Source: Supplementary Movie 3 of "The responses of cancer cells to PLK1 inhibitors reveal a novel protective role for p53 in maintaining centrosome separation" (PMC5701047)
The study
The authors treat human cancer cell lines with or without the tumour suppressor p53 with drugs that inhibit PLK1, a kinase with several roles in mitosis, and compare how the cells respond.

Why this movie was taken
It is one of four matching movies (p53+/+ or p53-/- cells, each untreated or drug-treated). This one shows HCT116 colon carcinoma cells with normal p53 (p53+/+), treated with 20 nM of the PLK1 inhibitor GSK461364. DNA is stained with the live dye SiR-DNA (far-red channel, shown in grey), so nuclei and chromosomes appear bright. Single panel, 40x objective, four optical sections 5 µm apart; how they were combined is not stated. Images were taken every 4 min for 250 time points; this file has 224 frames, so whether some time points were left out is unsure. No clock or scale bar is visible in the first and last frames.

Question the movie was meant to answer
When PLK1 is inhibited, what happens to the chromosomes of p53+/+ cells that enter mitosis, how long do they stay in it, and how does it end?

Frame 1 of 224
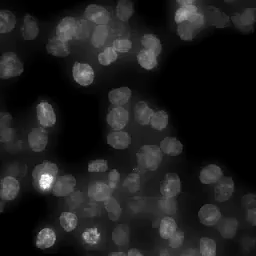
These are HCT116 colon carcinoma cells growing in loose islands, with SiR-DNA marking their chromatin, so the stain tells us about chromosome compaction and position but not directly about spindles or cell borders. Normally, a cell entering mitosis condenses its chromosomes, dissolves the nuclear envelope and builds a bipolar spindle. The checkpoint holds it there until every kinetochore is attached, and anaphase then follows, usually within about an hour. PLK1 supports several of these steps: it matures centrosomes so they can nucleate enough microtubules, helps the spindle become bipolar and stabilises kinetochore attachments. GSK461364 at 20 nM should therefore weaken chromosome alignment and prolong checkpoint arrest, perhaps only partly at this dose. With p53 intact, cells could also stop cycling or die after a long or faulty mitosis.

At the start, most cells are in interphase, with smooth-edged, oval nuclei and diffuse, mildly textured chromatin. One cell near the lower edge of the island has a ragged, clumped DNA mass with no smooth nuclear outline, so it is probably in early mitosis, around prometaphase. Another DNA mass, overlapping a larger nucleus, is far brighter and compact; it could be mitotic chromosomes or the shrunken chromatin of a dying cell, and its later behaviour should decide.

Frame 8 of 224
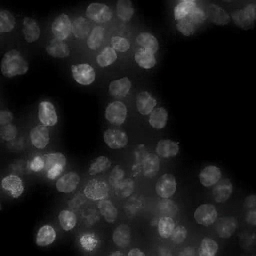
The very bright DNA mass belonged to a dividing cell, which settles the earlier doubt about cell death. Its chromosomes separated into two compact, parallel sets within one frame, and over the next roughly 20 minutes the sets swelled and dimmed as the daughters' chromatin decondensed. This cell therefore satisfied its checkpoint and had a working bipolar spindle; it may have passed its most PLK1-dependent steps before the inhibitor took full effect, or 20 nM may block only partly.

The cell at the lower edge behaves differently. Its chromosomes formed a ring with a hollow centre, then a filled, ragged cluster, without anaphase in about 28 minutes. A prometaphase rosette, chromosomes around a monopolar spindle, or a plate seen end-on could each explain the ring.

Two other cells, a large one within the island and one at its left side, now have coarsely speckled chromatin, probably early prophase condensation, although poorer detail in the first frames may exaggerate the change.

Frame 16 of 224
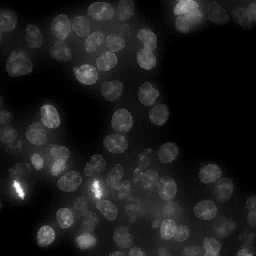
The two speckled cells were indeed in prophase, and both have now built spindles that can gather their chromosomes. Their condensed threads still filled a nucleus-sized area at frame 9, collapsed into bright, ragged clusters by frame 11, and formed edge-on plates by frames 12–13, roughly 12–16 minutes later. Such plates require opposing pulls from two poles, so PLK1 inhibition has not left these spindles monopolar, and PLK1 activity is probably only partly blocked. Neither cell has entered anaphase. The left cell has held a tight plate for about 16 minutes, which is not yet abnormal, while the central cell's plate broadened at frame 15 and then narrowed, through either plate rotation or unsteady attachments.

The lower-edge cell's ragged cluster became a broad, smoother and dimmer mass without two clearly separated sets. It could be leaving mitosis without visible segregation, separating along the viewing axis, or drifting out of focus. The earlier daughters remain small, with chromatin still dimming as it decondenses.

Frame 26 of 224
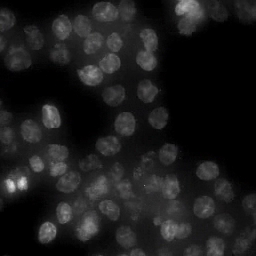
Both cells that had aligned their chromosomes have now satisfied the checkpoint and segregated them, so at this stage PLK1 inhibition delays mitosis little, if at all. The central cell's plate split by frame 18, about 28 minutes after its condensed cluster formed. The left cell's plate lost its sharp edge-on form at frame 21, probably by rotating, and two sets had separated by frame 23, at roughly 48 minutes. Neither shows an obvious lagging chromosome, though small ones could be missed.

The central cell's exit may be less normal. Its sister sets decondensed within minutes, then drew together and by frame 26 looked like one broad, mottled mass. Cytokinesis may have failed, since PLK1 is known to help recruit the RhoA activator Ect2 to the midzone, but two daughters may simply overlap in depth.

The lower-edge cell's chromatin has smoothed and expanded, confirming mitotic exit. From about frame 19 it forms two touching lobes, one brighter than the other, so its sister sets probably did separate along the viewing axis and now lie partly over each other. The earliest daughters remain separate.

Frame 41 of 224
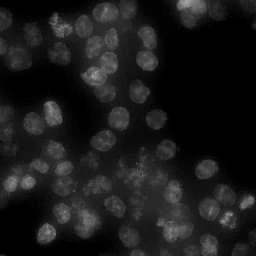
Three more cells have entered mitosis, and they test the inhibitor better because they condensed their chromosomes at least two hours into the recording. The upper-left cell went from a smooth nucleus to speckled prophase chromatin by frame 39, then to ragged, spreading chromosomes by frame 41, so its nuclear envelope probably broke down within those 8 minutes. A lower-right cell, speckled at frame 36, arranged its chromosomes in a ring by frame 39 that became a clumped, uneven cluster. This could be a normal prometaphase rosette or a poorly separated spindle. Its neighbour at the edge of the field gathered a ragged mass into a compact bar, probably a plate, which would again indicate bipolar pulling. None has been in mitosis long enough to count as delayed.

The left cell's daughters have formed two rounded, separate nuclei that are slowly dimming as their chromatin decondenses. The lower-edge cell's chromatin is now two rounded, touching lobes, as expected of two daughter nuclei at different depths, though the stain cannot show whether a cell border lies between them. The central mass remains broad and mottled, so failed cytokinesis is still possible there but unproven.

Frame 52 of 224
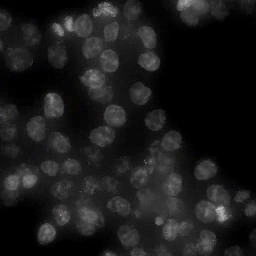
Two of the three cells that condensed their chromosomes well into drug exposure have now completed segregation, so 20 nM still leaves enough PLK1 function, or enough backup, for bipolar spindles and checkpoint release. The upper-left cell drew its scattered chromosomes into a tight plate by frame 45 and split them by frame 50, about 36–44 minutes after probable envelope breakdown, with no obvious laggards. The edge cell separated its sets by frame 47, and its two daughters are already dim and well apart, evidence against a general failure to separate.

The lower-right cell is less steady. Its clumped chromosomes formed a narrow plate by frame 45, which confirms bipolarity and makes the earlier ring a probable prometaphase rosette. The plate then broadened and remains unsplit about 52 minutes after the ring. Plate rotation could explain this, as could weakened kinetochore attachments that keep the checkpoint active.

A fourth cell, at the top, went from an intact nucleus to ragged, condensed chromosomes within 8 minutes, so mitotic entry continues.

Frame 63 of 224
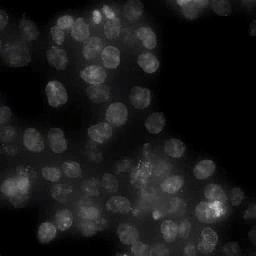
The drug now produces sharply different outcomes in neighbouring cells. The top cell passed through mitosis at a normal pace: its ragged chromosomes gathered into a clump, formed a tight plate by frame 56 and had split by frame 59, about 28 minutes after they were first seen condensed. Its two sets are now dimming as they decondense, so this cell built a bipolar spindle and satisfied its checkpoint.

The lower-right cell is the first clear candidate for delay. It still has not segregated about 96 minutes after its ring stage, and its plate has loosened into a broad, ragged cluster. Plate rotation could explain the shape but not the duration. Kinetochore attachments weakened by low PLK1 activity probably keep the checkpoint signalling.

The upper-left daughters have formed separate interphase-like nuclei. The left cell's daughters now appear to touch and blur together; overlap, defocus or incomplete cytokinesis could explain this. A nucleus near the lower edge has become coarsely speckled, possibly early prophase.

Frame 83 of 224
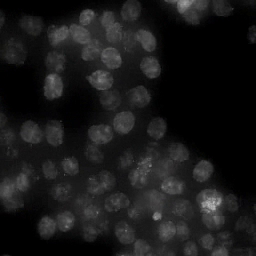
The contrast between cells sharpens: one cell completes mitosis quickly while the lower-right cell stays arrested. The speckled lower-edge nucleus was indeed in prophase. Its chromosomes became a ragged, condensed cluster by frame 66, formed a tight plate by frame 70 and had split by frame 73, about 40 minutes after the prophase frame. Its daughters have since dimmed as their chromatin decondenses. More than four hours into the recording, 20 nM inhibitor still permits rapid bipolar division in this cell.

The lower-right cell has now gone nearly three hours since its ring stage without anaphase or decondensation, so it has neither divided nor slipped out of mitosis. Its chromosomes remain a bright, irregular cluster and have not regained a tight plate. Unstable kinetochore attachments probably keep the checkpoint active; prolonged spindle pulling could also have begun separating sister chromatids (cohesion fatigue), which this DNA stain cannot resolve.

The top cell's daughters have formed separate nuclei. The left pair is again distinguishable, favouring overlap or defocus over fusion.

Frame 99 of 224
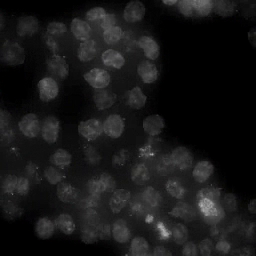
The lower-right cell has now been held in mitosis for about four hours after its ring stage, with no anaphase and no decondensation. Its chromosomes keep shifting between a rounded cluster, an elongated mass and a ragged bar, ending as a compact, granular oval, so the spindle is probably still pulling on them without achieving stable alignment. Rotation may add to the shape changes, and cohesion fatigue remains possible but unresolved.

Nearby, another cell shows that spindle assembly is not generally blocked more than six hours into the recording. Its nucleus was smooth-edged at frame 94, speckled with condensing chromatin at frame 96, and gathered into a bright bar, probably an edge-on plate, by frame 99. This suggests bipolar pulling within about 12 minutes; segregation has yet to be seen.

A punctate DNA cluster in the island's interior became more distinct and compact. It could be fragmenting chromatin or stain aggregates. The small, dense body beside the new plate stays unchanged, probably a dead-cell remnant.

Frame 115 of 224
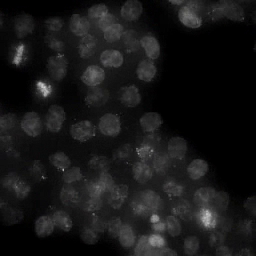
The inhibitor's effect remains uneven: the lower-right cell is still arrested about five hours after its ring stage, while its neighbours keep building bipolar spindles. Its condensed chromosomes shift between granular oval and rounded clusters without anaphase or decondensation, so checkpoint signalling probably persists with no stable alignment.

The nearby plate-forming cell has now divided. Its plate broadened at frame 107 and looked hollow at 108–109, as a plate turning end-on would, and two sets were distinct by frame 111, about 60 minutes after visible condensation. It therefore satisfied its checkpoint with little delay. The sets look unequal: the upper one is small and dims quickly as it decondenses, while the lower one stays larger and brighter over another nucleus. Overlap and depth could explain this, but unequal segregation is possible.

Two more cells at the left of the island have entered mitosis more than seven hours in. One went from a near-smooth nucleus at frame 104 to ragged chromosomes at 107 and a plate by 110, which began to broaden at 115. The other went from speckled chromatin at frame 110 to a plate by 115. Neither has segregated.

The interior punctate cluster neither aligns nor disperses. It holds only about half the lower-right cell's DNA signal, which favours dye puncta or fragmented chromatin, but a dim, held mitotic cell would also fail to align.

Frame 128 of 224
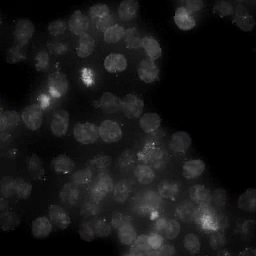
The inhibited cells still pass the checkpoint more than eight hours into the recording, while the lower-right cell remains held. Both left-hand cells have divided. The upper one turned its plate from a bar at frame 117 into a hollow ring at 119, then had two sets by 121. A bipolar plate can therefore look like a ring when viewed along the spindle axis, so rings alone are poor evidence for monopolar spindles.

The lower one kept its plate shape only until about frame 114, was a lumpy cluster from 116 to 124, yet separated two sets by 126, about 76 minutes after its ragged, condensed stage. Rotation or temporarily weakened alignment could explain the lost plate; this is the slowest division so far that still ended in two sets, so its kinetochores evidently satisfied the checkpoint, but late.

A third, more central cell progressed from speckled prophase chromatin at frame 124 to ragged chromosomes at 126 and a compact bar, probably a forming plate, by 128.

The lower-right cell, about six hours past its ring, has a looser, irregular cluster without clear separation. Decondensation or chromatid scattering cannot yet be established.

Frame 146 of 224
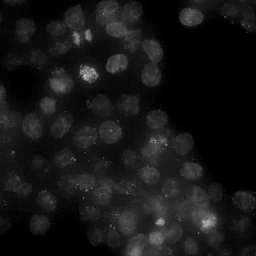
Low PLK1 activity now appears to be delaying a second cell, while its immediate neighbour divides on schedule. The central cell's bar did not mature into a stable plate: by frame 131 its chromosomes had spread into a ragged cluster, and they end as a rounded, granular mass, still condensed and unsegregated about 88 minutes after speckled prophase. My "forming plate" was therefore premature. A tilted plate could look round, but the granularity and duration make unstable attachments and continuing checkpoint signalling more likely.

The cell just above it went from speckled chromatin at frame 134 to a ragged ring at 137, a tight plate by 140 and two clean sets by 146, about 48 minutes in all, so bipolar spindles still form and satisfy the checkpoint nearly ten hours in.

The left-hand daughters are dimming as they decondense. The lower-right cell remains a compact bright cluster roughly seven hours after its ring, so it has still neither divided nor slipped out of mitosis.

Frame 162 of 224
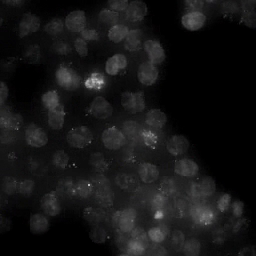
The second delayed cell is now firmly arrested: the central cell is still in mitosis about two and a half hours after speckled prophase. Its chromosomes alternate between a rounded granular ball and a wider, lobed mass without forming a lasting plate, and end in coarser, brighter clumps. Tilt can no longer explain this, so kinetochore attachments are probably unstable and checkpoint signalling persists. The clumping could be chromosome crowding or early death-related compaction.

A cell at the right-hand edge shows the opposite outcome. It went from a dim interphase nucleus to ragged chromosomes by frame 149, a plate by 151 and two sets by 155, about 24 minutes after its ragged stage. Its daughters, like those of the upper cell, are now decondensing.

The lower-right cell, about eight hours past its ring, shows no anaphase, but its chromatin lost about a fifth of its brightness relative to its neighbours between frames 149 and 157 and blurred, leaving bright specks. It may be slipping out of mitosis or starting to die, though defocus beneath neighbours could look similar.

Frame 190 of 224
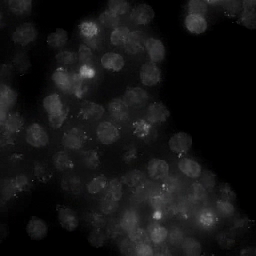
The second arrested cell, the central one, has broken its hold about four hours after speckled prophase, and its chromatin has divided very unevenly. Its chromosomes stayed clumped and granular through frame 181, stretched out at 183–184, and by frame 185 formed one large, compact mass and a much smaller piece. The two then moved apart in opposite directions through frame 190, the large mass becoming smoother and two-lobed while the small piece dimmed and blurred. Movement of two sets away from each other favours anaphase with poorly attached chromosomes over slippage, which would leave one mass, and over apoptosis. At first the small piece held well under half of the large one's signal, although part of it may lie out of focus.

A cell at the top of the island brightened by frame 176 and formed a plate by 181, but its chromosomes then loosened into a granular ball, unsegregated after nearly an hour. Plate rotation or unstable attachments fit.

The lower-right cell's chromatin has not recovered its earlier brightness, but it is again a compact, coarsely granular, rounded cluster ten hours after its ring. It has formed no smooth nucleus, so it has not slipped out of mitosis; a change of depth could account for the lasting dimming.

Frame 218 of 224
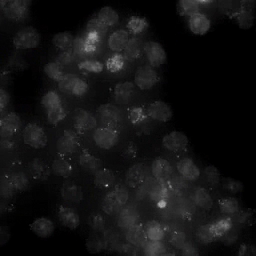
The central cell has left mitosis rather than died. Its larger chromatin mass dimmed steadily and by frame 209 had become a smooth, elongated nucleus, which is decondensation, not apoptotic shrinkage. The smaller piece also decondensed: it spread into a dim, rounded, nucleus-sized mass from about frame 196, beside the neighbouring nuclei, and stays apart from the larger one. Two decondensing masses fit an unequal anaphase better than slippage, and both daughters are probably aneuploid, although crowding makes the smaller one hard to outline.

Failure to keep chromosomes aligned is now recurring. The central cell's right-hand neighbour went from speckled prophase at frame 199 to a ragged plate by 204, then loosened into a granular ball, still unsegregated after about 76 minutes. The top cell, in mitosis for over two and a half hours, has stretched its chromosomes into two uneven, touching clumps, either faulty segregation or a distorted cluster. Longer drug exposure may be weakening attachments, although cumulative light or dye stress could contribute: in other human cell lines, this stain disturbs chromosome segregation in a dose-, time- and light-dependent way (PMC10509460).

The lower-right cell's chromosomes have elongated but remain condensed about 12 hours after its ring. Another cell at the top has just condensed its chromosomes, so mitotic entry continues.

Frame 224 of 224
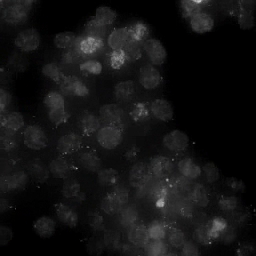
The top cell had not begun anaphase: its two clumps merged by frame 220 into one granular cluster, briefly hollow around frames 221–222. I had left faulty segregation open, but an unsettled, still-arrested chromosome mass now fits better, after about three hours in mitosis. The central cell's right-hand neighbour also remains condensed and unsegregated, about 100 minutes after prophase. Weakened kinetochore attachments probably keep both checkpoints active. The newest mitotic cell drew its ragged chromosomes into a narrow bar by frames 221–222, suggesting bipolar pulling, but they have since broadened.

The lower-right cell, over 12 hours past its ring, changed from granular to a smoother, lumpier mass from frame 222. This could be the start of death or slippage, or defocus; the recording ends too soon to tell. The central cell's nucleus stays smooth, supporting mitotic exit.

Overall, 20 nM gives mixed outcomes: many timely divisions, several prolonged arrests and one abnormal exit. p53's contribution needs the matching p53-/- movies.

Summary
PLK1 helps cells mature centrosomes, build a bipolar spindle and stabilise kinetochore attachments, and the checkpoint delays anaphase until chromosomes are properly attached. In these HCT116 cells at 20 nM inhibitor, that system was weakened unevenly. Times assume every frame is 4 min apart; if the 250 time points were thinned evenly to 224 frames, they would be about 12% longer.

Most cells that entered mitosis condensed their chromosomes, formed a plate and segregated, from early in the recording until at least 10.3 h (frame 155). In eleven such divisions, ragged chromosomes split into two sets after about 24–76 min, with a median near 32 min; four divisions followed in the untreated p53+/+ movie took about 24 min. Their plates show that bipolar spindles could still form. Other cells failed to keep their chromosomes aligned. The lower-right cell formed a ring at about 2.5 h and a plate by 2.9 h, lost the plate, and was still condensed at the end (14.9 h). The central cell entered prophase at 8.2 h, held a granular cluster for about 4 h, then pulled its chromatin into a large and a much smaller set, and both decondensed. Two later cells, entering mitosis at about 11.7 and 13.2 h, were still unsegregated at the end. Checkpoint signalling probably sustained these arrests.

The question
The movie answers partly. Chromosomes of inhibited p53+/+ cells either align and segregate promptly (frames 45–50, 56–59, 140–146, 149–155), align and segregate late (frames 107–126), or scatter into ragged, granular clusters that do not hold a plate (frames 63–224, 131–181, 184–224). Mitosis therefore lasts from about half an hour to more than 12 h. Most exits were two-set divisions; the central cell left after about 4 h by what looks like a very unequal anaphase (frames 183–209). I saw no clear death from mitosis. Three prolonged or delayed mitoses had no visible end, crowding hid some outcomes, and a dim granular cluster in the island's interior (about frame 88 to the end) could not be classified as a held cell or as dye puncta. In the matching treated p53-/- movie, roughly twenty condensed, unsegregated clusters are visible at once (frame 100), against at most about four here, which fits p53 limiting the arrest; one field of each cannot show how.

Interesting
First, the lower-right cell and the top cell each formed a plate and then lost it, suggesting that holding alignment is more sensitive to 20 nM than making a bipolar spindle. In HeLa cells, PLK1 bound to astrin helps maintain the plate during a long metaphase (PMC7803464), and extended metaphase arrest alone can scatter chromosomes by partial cohesion loss (PMC3149067). Either could apply; plate rotation contributes less as time passes. Confidence is moderate. Label kinetochores, tubulin and cohesin, and image at higher axial resolution.

Second, neighbouring cells under the same drug had very different fates, and three of the four held cells entered mitosis after 8 h. Differences in residual PLK1 activity, slow drug accumulation, or light and dye stress are possible; this stain is known to impair segregation with dose, time and light (PMC10509460). Confidence in the variation is high, in its cause low. Use a PLK1 activity reporter and shorter or dimmer imaging, and score all untreated divisions late in the recording.

Third, the central cell apparently left mitosis with unevenly partitioned chromatin, so its daughters are probably aneuploid. Whether p53 then stops their cycle is unknown, and PLK1 inhibition can itself blunt the p53 response to long mitosis (PMC10702821). Confidence is moderate, because depth may exaggerate the inequality. Follow such cells longer with p21 and FUCCI reporters, and count chromosomes by FISH.

